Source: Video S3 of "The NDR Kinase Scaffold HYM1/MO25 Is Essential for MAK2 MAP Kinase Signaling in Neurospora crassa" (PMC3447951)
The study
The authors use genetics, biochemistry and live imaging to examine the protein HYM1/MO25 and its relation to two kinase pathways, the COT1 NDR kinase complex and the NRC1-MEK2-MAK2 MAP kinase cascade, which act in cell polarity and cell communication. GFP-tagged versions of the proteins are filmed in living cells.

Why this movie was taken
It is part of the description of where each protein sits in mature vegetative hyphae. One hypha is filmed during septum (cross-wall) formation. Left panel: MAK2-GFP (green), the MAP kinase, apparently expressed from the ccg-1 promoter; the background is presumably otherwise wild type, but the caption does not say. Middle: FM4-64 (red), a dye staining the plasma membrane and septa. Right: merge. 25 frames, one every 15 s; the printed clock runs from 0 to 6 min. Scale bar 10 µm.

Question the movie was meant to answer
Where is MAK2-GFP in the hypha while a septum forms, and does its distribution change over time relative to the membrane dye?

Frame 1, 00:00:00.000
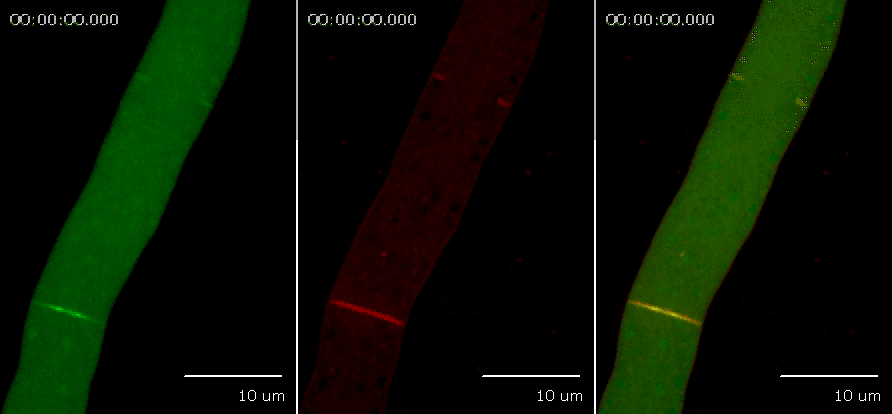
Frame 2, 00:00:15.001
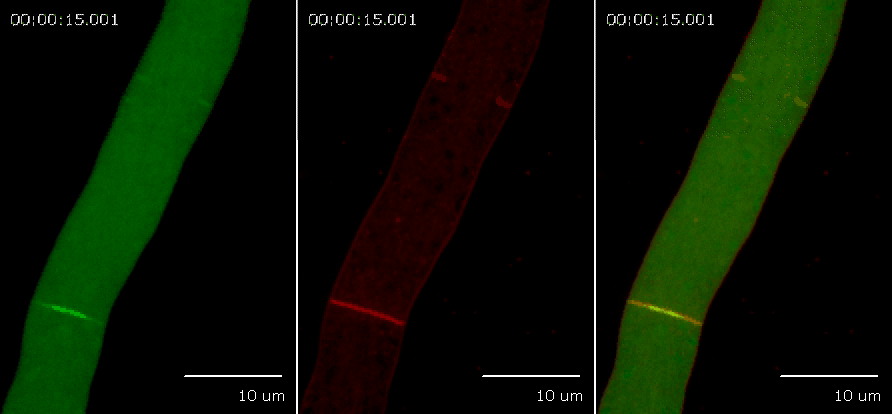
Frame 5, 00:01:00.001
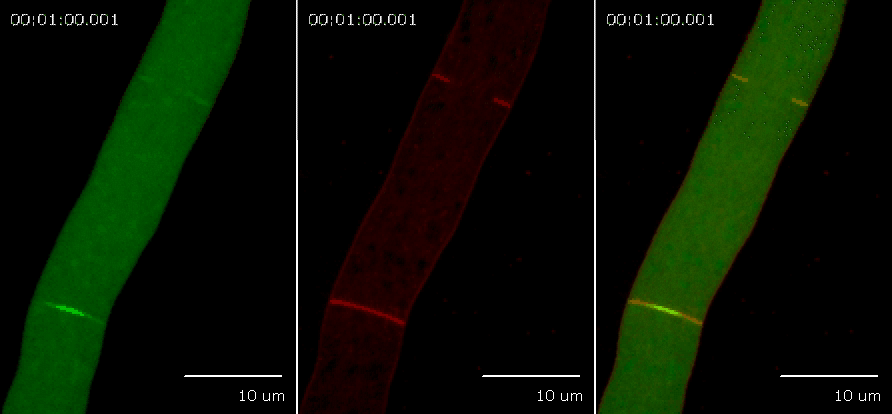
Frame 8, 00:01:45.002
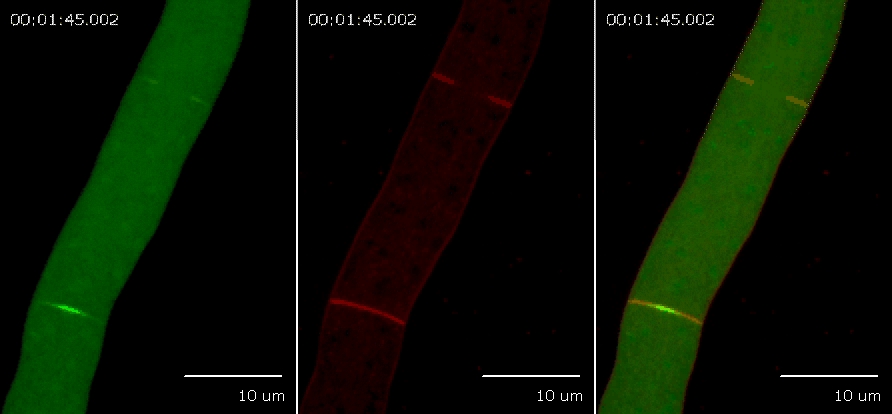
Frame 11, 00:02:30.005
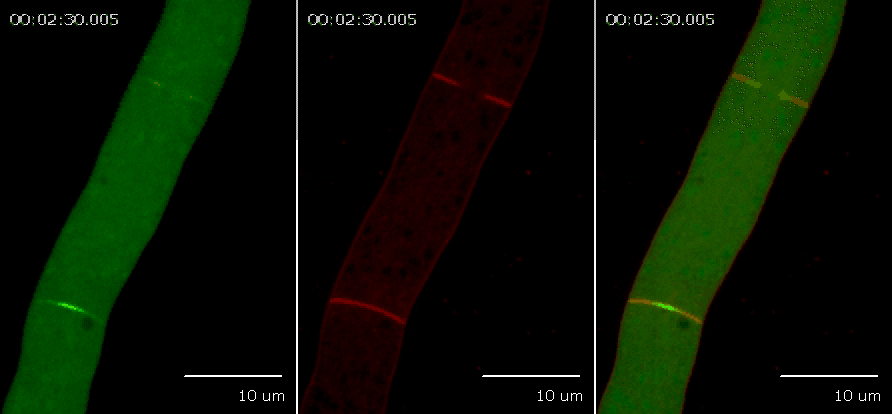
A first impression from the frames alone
MAK2 zone keeps narrowing after the membrane looks complete, then stops at a finite width. In the frames, FM4-64 runs wall to wall at the older septum throughout, yet MAK2 goes from two spots to one bar and shortens from about 3.5 to 2 µm by about frame 9, with little change in total signal, and then holds. The younger septum starts the same sequence: about 3.3 µm at frame 17 to 2.6 µm at frame 25. Late narrowing is also much slower than membrane ingrowth (about 1 µm per 45 s). Inference: a second, slower phase compacts a MAK2 ring into a pore-rim collar after ingrowth. A central pore is established for Neurospora septa, but this two-phase MAK2 behaviour is not explained by the background.

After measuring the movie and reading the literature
Kinase ring tightens briefly after cross-wall looks closed
In one of two cross-walls filmed in a fungal thread, a ring of the signalling kinase MAK2 clearly kept tightening for about two minutes after the membrane looked closed and then held at about 2 µm wide, most likely as the tail end of ordinary ring constriction.

Neurospora cross-walls close by an inward-moving ring and, by established knowledge, keep a central pore. Does the kinase MAK2 do something of its own once the membrane seems closed? No z-stack, ring marker, inhibitor or FRAP exists here, so mechanism is untested.

What is seen: in 1 of 2 MAK2 septa, the older, FM4-64 runs wall to wall from frame 1 while MAK2 goes from two peaks to one bar and narrows from 3.56 to 2.06 µm by frame 9 at 0.77±0.06 µm/min, then holds near 2 µm. A measurement independent of ridge tracing agrees. The younger septum agrees in direction, not significantly by FWHM, and reaches no plateau.

Across the five proteins, clear narrowing after FM4-64 gap loss occurs in 3 of 7 scored septa (MAK2 older, HYM1 older, NRC1). It is directional in two, absent in MEK2 younger and very small in MEK2 older; COT1 could not be scored. It is therefore neither universal in these films nor special to MAK2.

The claimed slower second phase is not supported. The reader compared MAK2's outer width with the membrane's inner edge, which closes at 1.37 µm/min. Comparing outer width with itself across gap loss shows no detectable rate switch in 4 of 4 septa with both periods, although MEK2 is uninformative. The older MAK2 septum has no 'before' period. Later slowing is real: HYM1 older falls from 0.57 to about 0.18 µm/min, and MAK2 older stops.

'Complete' also depends on resolution. In both HYM1 septa the central dips in HYM1 and FM4-64 fill together after the half-level gap is lost, and a simulated section hides holes of 0.5-0.7 µm. An off-centre plane alone cannot give a plateau.

Evidence pulls both ways for MAK2. In the older septum's frame 1 the kinase dip (0.60) is deeper than the membrane dip (at least 0.85), suggesting a lag. In the younger septum MAK2 fills first. One plane cannot resolve this. The older septum bows by about 0.25 µm as MAK2 narrows, too little to cause it.

The source captions already state that rings constrict and accumulate around the pore, and its one MAK2 septum figure, 5A, is a still. The nearest paper, PMC3265482, shows BUD-6 ending as a persistent pore ring; PMC4011870 shows formin and BUD-4 ending as inner zones. Left as new is only the timing and width of the MAK2 belt, clear in one septum. I judge it the tail of ordinary constriction into a pore collar.

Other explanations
1. Separate slower second phase compacting a MAK2 collar after ingrowth (first reader; about 13%). For: f1 dip mismatch in the older septum; late slowing in HYM1 older; near-constant signal. Against: no rate switch at closure in 4 of 4 septa with both periods; in the younger MAK2 septum MAK2 fills before the membrane dye; no septum here was followed from open to plateau.
2. Off-centre or shifting focal plane (about 8%). For: single plane; FM4-64 gap drops abruptly from 1.6 to 0.05 µm (f14-15); the opposite dip order in the two MAK2 septa could reflect it. Against: grazing a linearly shrinking ring makes width fall ever faster to zero (simulation), but the older septum decelerates to a plateau and the septal line stays sharp.
3. Doming of the septum (about 2%). Sag 0.11 to 0.36 µm over f1-7, correlated with narrowing (r=0.94, f1-9). Too small geometrically: arc length changes about 1%. A companion in time, cause unknown.
4. Recruitment to the centre with loss at the edge (turnover). Not separable without FRAP and may coexist with the others; signal rises about 20% while the flanks fall (about 2% as sole cause).
5. Display or threshold artefact (about 3%). FWHM is peak-normalised, but fixed-threshold width also falls 3.8 to 3.1 then 2.2-2.5 µm and a ridge-independent measure agrees. Images are deconvolved and compressed; red-tinted pixels contaminate the younger septum's green panel in f12, f19 and f25.

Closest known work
- PMC3447951 (source, opened): same movie; ring constricts and ends at the pore. No timing against FM4-64.
- PMC3265482 (opened by passage): nearest. BUD-6 stays at the leading edge, finally concentrates as a ring around the pore and persists more than four hours. Different protein; no rates in passages read.
- PMC4011870 (opened by passage): Neurospora septum time series with FM4-64. Formin ends as the innermost third of the septum then disappears; BUD-4 covers the inner half and persists. Same kind of end state; no post-closure narrowing in passages read.
- PMC3998894 (opened by passage): arrival of COT-1, DBF-2 and MST-1 and time of complete constriction against FM4-64.
- PMC3804505 (opened by passage): septation kinases constrict and remain at the pore; CDC-7 seen only at mature pores.
- PMC12132425 (search opening only): fission yeast MO25 protein and ring stability, a lead.
Left as new: only the measured timing and plateau width of the MAK2 belt relative to FM4-64, clear in one septum. Searches found no paper reporting it.

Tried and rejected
- First ridge fit with two-sided background: the vacuole by the older septum bent the fit and gave a false left shoulder after f17; replaced.
- Peak-normalisation as sole cause: rejected by fixed-threshold width.
- Off-centre grazing as cause of the plateau: rejected by curve shape.
- Septal bowing as geometric cause: too small.
- Ridge-independent width for the younger septum: too noisy, not used.
- COT1: first script failed; repeat gave septal excess of about 0 to 25 grey levels against a neighbouring SD of 16-28, so width was not scored.
- Rate switch at closure: tested before and after in the same septum, none detected in 4 of 4.
- 'Both dyes fill together' as a general rule: holds for HYM1 (2 of 2 septa) but not for MAK2, whose two septa differ in opposite directions.

